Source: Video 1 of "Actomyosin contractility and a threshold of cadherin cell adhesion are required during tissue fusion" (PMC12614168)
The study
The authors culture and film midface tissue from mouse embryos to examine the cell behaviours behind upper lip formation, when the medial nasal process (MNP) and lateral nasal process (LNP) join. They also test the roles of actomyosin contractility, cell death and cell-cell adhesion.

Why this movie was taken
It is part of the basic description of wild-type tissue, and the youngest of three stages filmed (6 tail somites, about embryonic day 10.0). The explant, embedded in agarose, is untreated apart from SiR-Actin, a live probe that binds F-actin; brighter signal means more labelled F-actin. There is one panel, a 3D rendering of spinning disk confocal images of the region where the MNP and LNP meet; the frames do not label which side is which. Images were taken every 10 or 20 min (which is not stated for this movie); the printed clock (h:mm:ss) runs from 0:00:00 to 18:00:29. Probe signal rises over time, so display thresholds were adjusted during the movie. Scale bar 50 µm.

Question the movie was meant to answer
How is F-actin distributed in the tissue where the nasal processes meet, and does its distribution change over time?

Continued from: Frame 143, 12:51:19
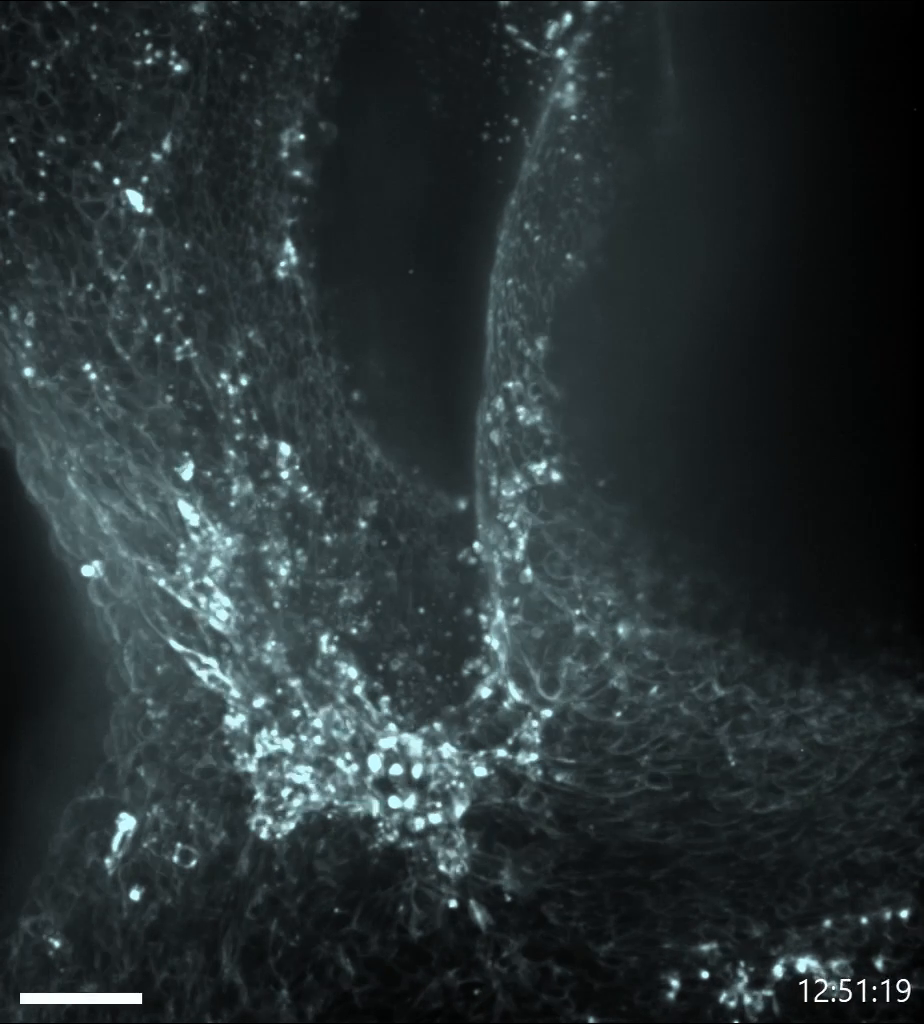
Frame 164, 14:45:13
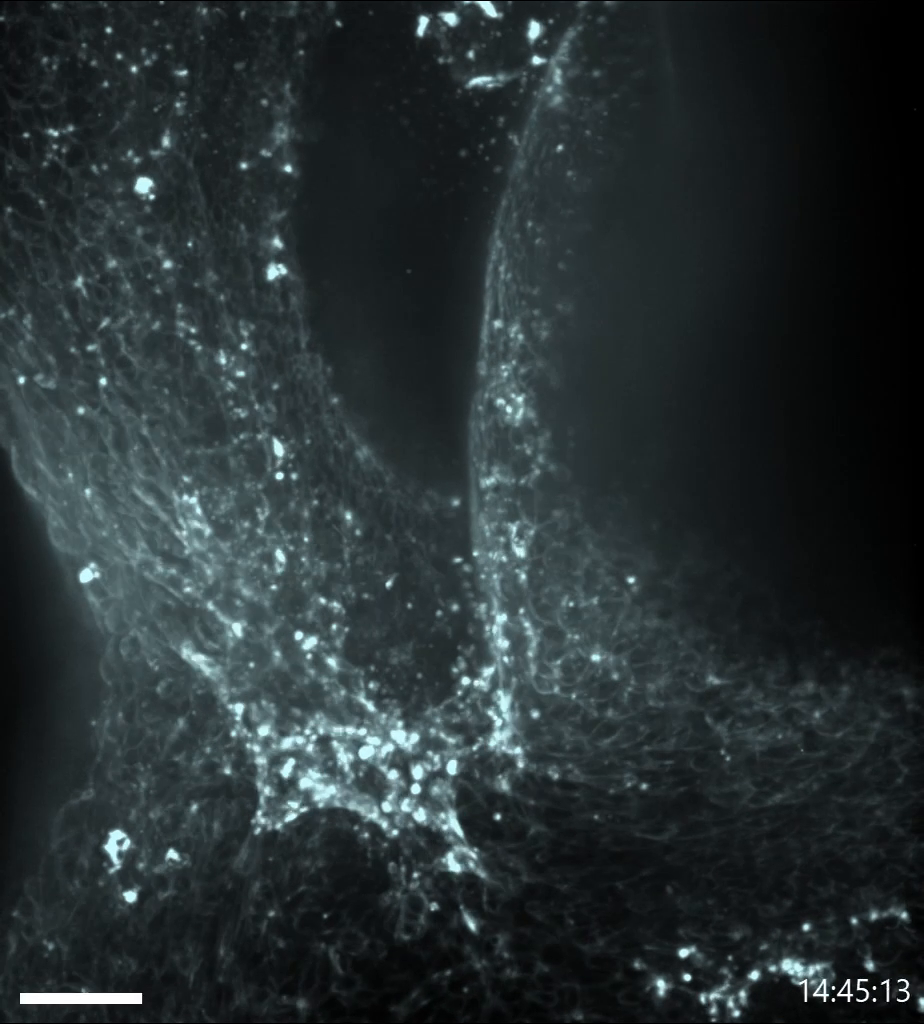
The junction cells now organise into a sharply bounded sheet with its corners anchored in the surrounding tissue, and this order lasts longer than earlier arches. From about 13:13 the ragged underside draws into an inward-curving rim, smooth by 13:45 and still present at 14:45, while the side facing the lined edge also becomes concave. The corners taper, one into a thickening arm made from the beaded outgrowth beneath. This is the shape expected of a contractile margin pulling between attachments, so sustained rim tension looks more plausible than I had allowed, though actin alone does not prove it. The round bodies inside persist, so this change in shape comes without clearance.

At the base of the lined edge, the looping strands gather into a narrow column; the strand bridging to the cluster lasts to about 14:07, then becomes beaded. The long, actin-rimmed cells on the outer flank lose much of their bright outline, so their pulling or intercalation was probably not sustained.

Far from the junction, intensely actin-bright elongated bodies spread from the tip of the lined process into the mouth of the gap; shed cells are likely, but migrating cells would look similar. The gap itself widens by only about 3 µm, so its opening has slowed, and zippering is still not evident.

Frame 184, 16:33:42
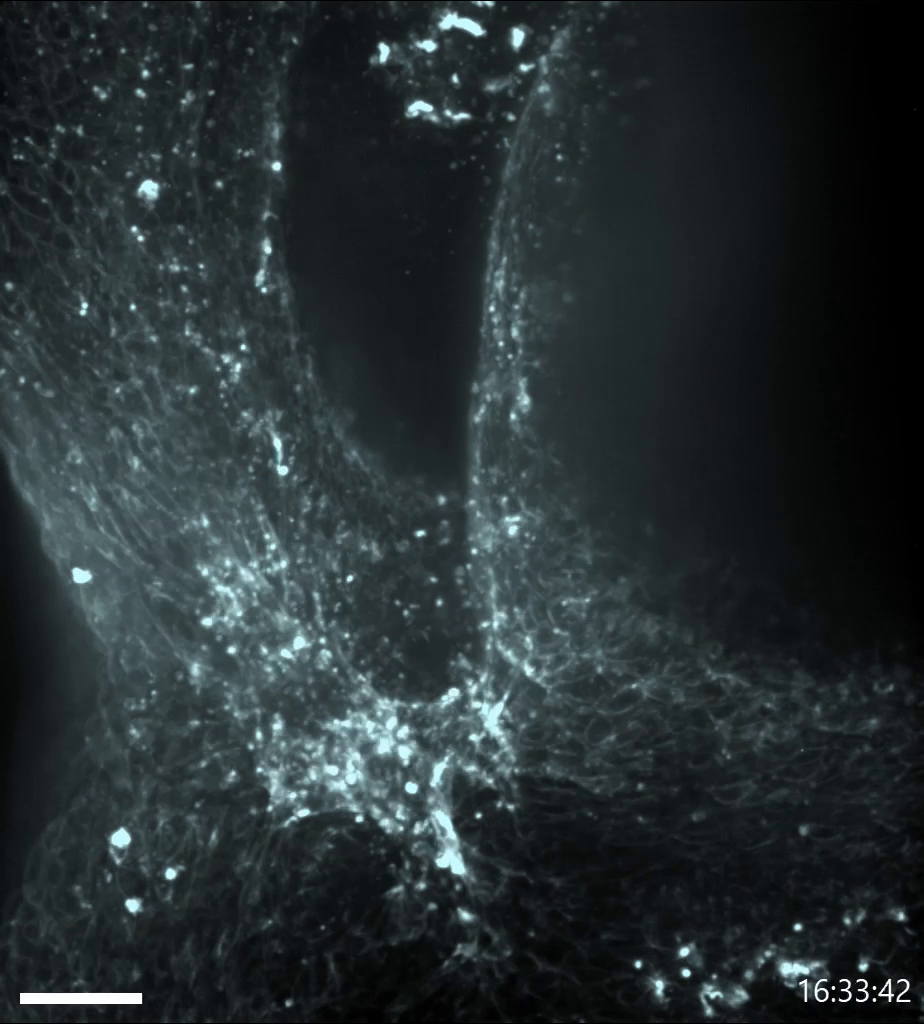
The junction cells consolidate their attachment to the lined process while the sharply bounded sheet loosens. Between about 15:01 and 15:39 actin-rich cells and strands join the cluster to the base of the lined edge, forming a curved rim around the bottom of the gap that persists to 16:33. This rim lies about 9 µm closer to the open gap than the cluster's border did at 14:45, although landmarks around it move only 1–2 µm. Cells spreading or pulling across renewed contacts could both build and raise it. The arm beneath thickens into a curved, actin-rich strand beside a dark pocket, most distinct from 15:55, as expected of a loaded attachment, although bundled or overlapping cells would look similar.

The underside rim stays smooth to about 15:40, then turns beaded and ragged, so its tension, if present, lasted a few hours rather than being permanent. Inside, many large round bodies give way to finer granules by 16:33, fitting fragmentation or digestion by neighbours.

Farther up the opposite process, beads gather into a new actin-rich patch from about 15:55, perhaps local cell remodelling or debris uptake. The gap above widens by another 2–3 µm, so the rising bridge has not drawn the free edges together and is not clear zippering.

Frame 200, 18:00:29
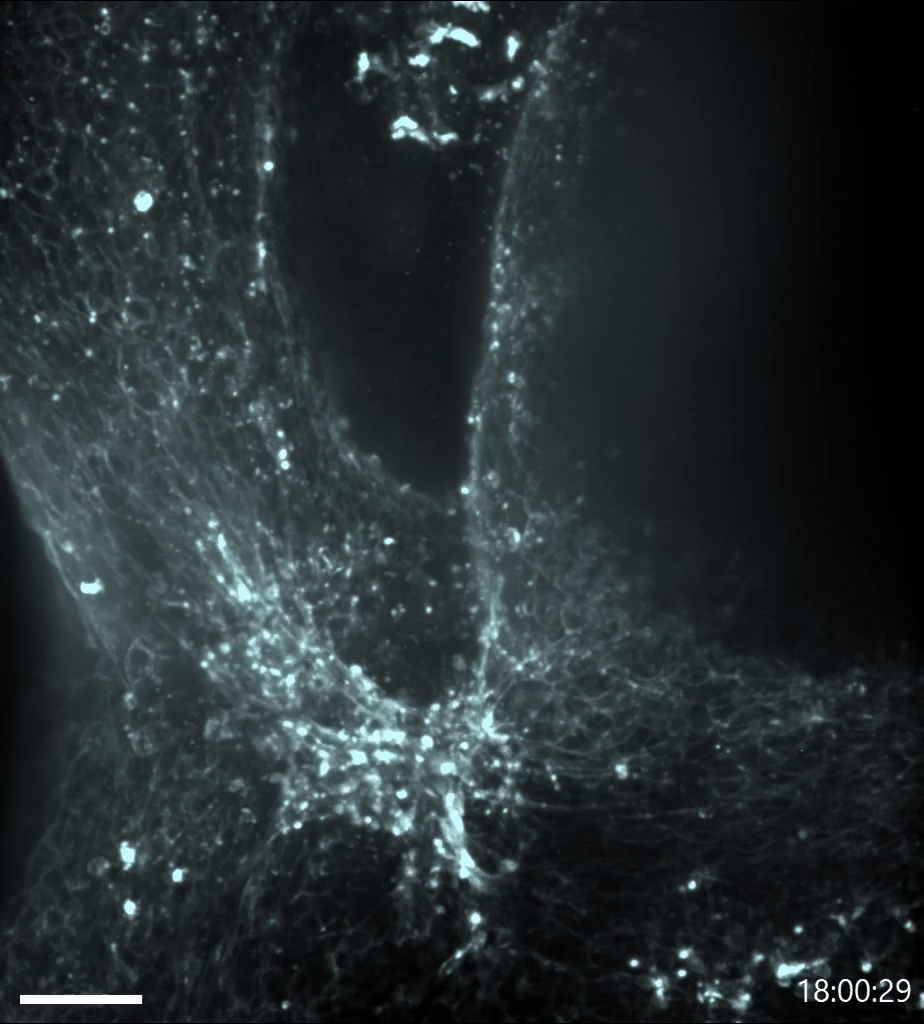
The junction cells extend their actin-rich zone up the opposite process, so F-actin now forms a U-shaped band around the bottom of the gap, enclosing a pocket whose epithelium has little actin. The patch there resolves into elongated cells or strands aimed at the junction from about 17:00 to 17:33. I had left debris uptake open for it; this alignment favours cell remodelling, although bright bodies remain within it. A smooth strand along the pocket's lower rim links patch and cluster by about 17:33, then gains beads by 18:00. Contraction along shared contacts or cells crawling toward the junction could both align cells this way.

Inside the cluster, scattered bodies give way to short, bright rows across the junction by 18:00, perhaps cells lining up under tension. Round bodies persist, so clearance is incomplete, while the arm beneath holds as a bright attachment. Farther out, actin-rimmed round cells become distinct from about 17:17, possibly swelling or rounding up.

The rim at the pocket's base holds its level while the gap above widens by about 5 µm, to 85 µm. Over 18 hours this rim has dropped back and then recovered most of the lost ground, so actin has been reorganised repeatedly without a clear net advance or zippering of the free edges.

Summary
The MNP and LNP are neural crest-derived outgrowths covered by epithelium. Where they meet, surface cells keep rearranging an actin-rich cluster, while most surrounding cells show only thin cortical actin. From 0:00 to about 3:50 the cluster resolves into thick strands around openings, and its contacts repeatedly stretch, break and re-form. From about 4:20 its actin becomes beaded into round bodies, probably dying, extruding or engulfed cells, although living blebbing cells would look similar. A central opening, present by about 5:14, widens to 7:03, refills by 7:46, and the cluster is full of round bodies at 10:13. After about 12:00 the upper core fades while the base stays bright. A sheet with an inward-curving underside is present from about 13:13 to 15:40. The cluster then links firmly to the lined edge, and by 18:00 actin-rich cells form a U-shaped band around the bottom of the gap, with an arm beneath. Meanwhile the free edges above move apart instead of zippering. Explants from older embryos in the same study, filmed the same way, do close their gap (16 tail somites), so the young age is a more likely reason than culture alone.

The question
F-actin is concentrated where the processes meet and along one free edge, against thin cortical outlines elsewhere; 0:00 and 2:53 show this clearly. Its distribution does change: an irregular cluster at 0:00 becomes an open network at 7:03, scattered bodies at 10:13, and a band joining both processes at 18:00. The lined edge stays continuous through 10:13 but is more beaded by 18:00. The movie answers where actin lies clearly, and how it changes only partly. Shapes are clear at roughly 10-minute steps, but rising probe signal, adjusted thresholds and saturation of the brightest cells prevent comparing amounts. A 3D rendering can mix depths, and actin alone does not measure contractility. The probe can itself disturb tissue: high doses over 12 hours malformed chick embryos, though low doses did not (PMC8303455).

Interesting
1. The gap between the processes is about 45 µm wide at 0:00 and 40 µm at 2:53, then opens to about 85 µm by 18:00, mostly between 4:00 and 13:00, even as actin bridges its base. The surface of the opposite process shortens in view by about half, so that process may be turning or narrowing; splaying growth or tilt of the explant could contribute. I am confident of the apparent widening, unsure of its cause. Measure 3D distances with nuclear labels in several explants.

2. The actin-rich rim at the gap's base falls back about 15 µm when a bridging strand is lost near 7:00, then climbs by roughly 14 µm relative to the lined edge between 10:13 and 16:33. Over part of this time the cluster's underside is a smooth concave rim between tapered corners, and one corner's arm outlasts it. A contractile margin could explain both, but tension is only plausible. Cut the rim and arm by laser and measure recoil, with and without myosin inhibition, alongside myosin imaging.

3. An actin-bright cell high on the opposite process repeatedly changes between branched, granular and compact forms while staying nearby, ending round. It may be a phagocyte or a slowly dying cell; I am unsure which. Combine macrophage and caspase reporters with debris labelling.

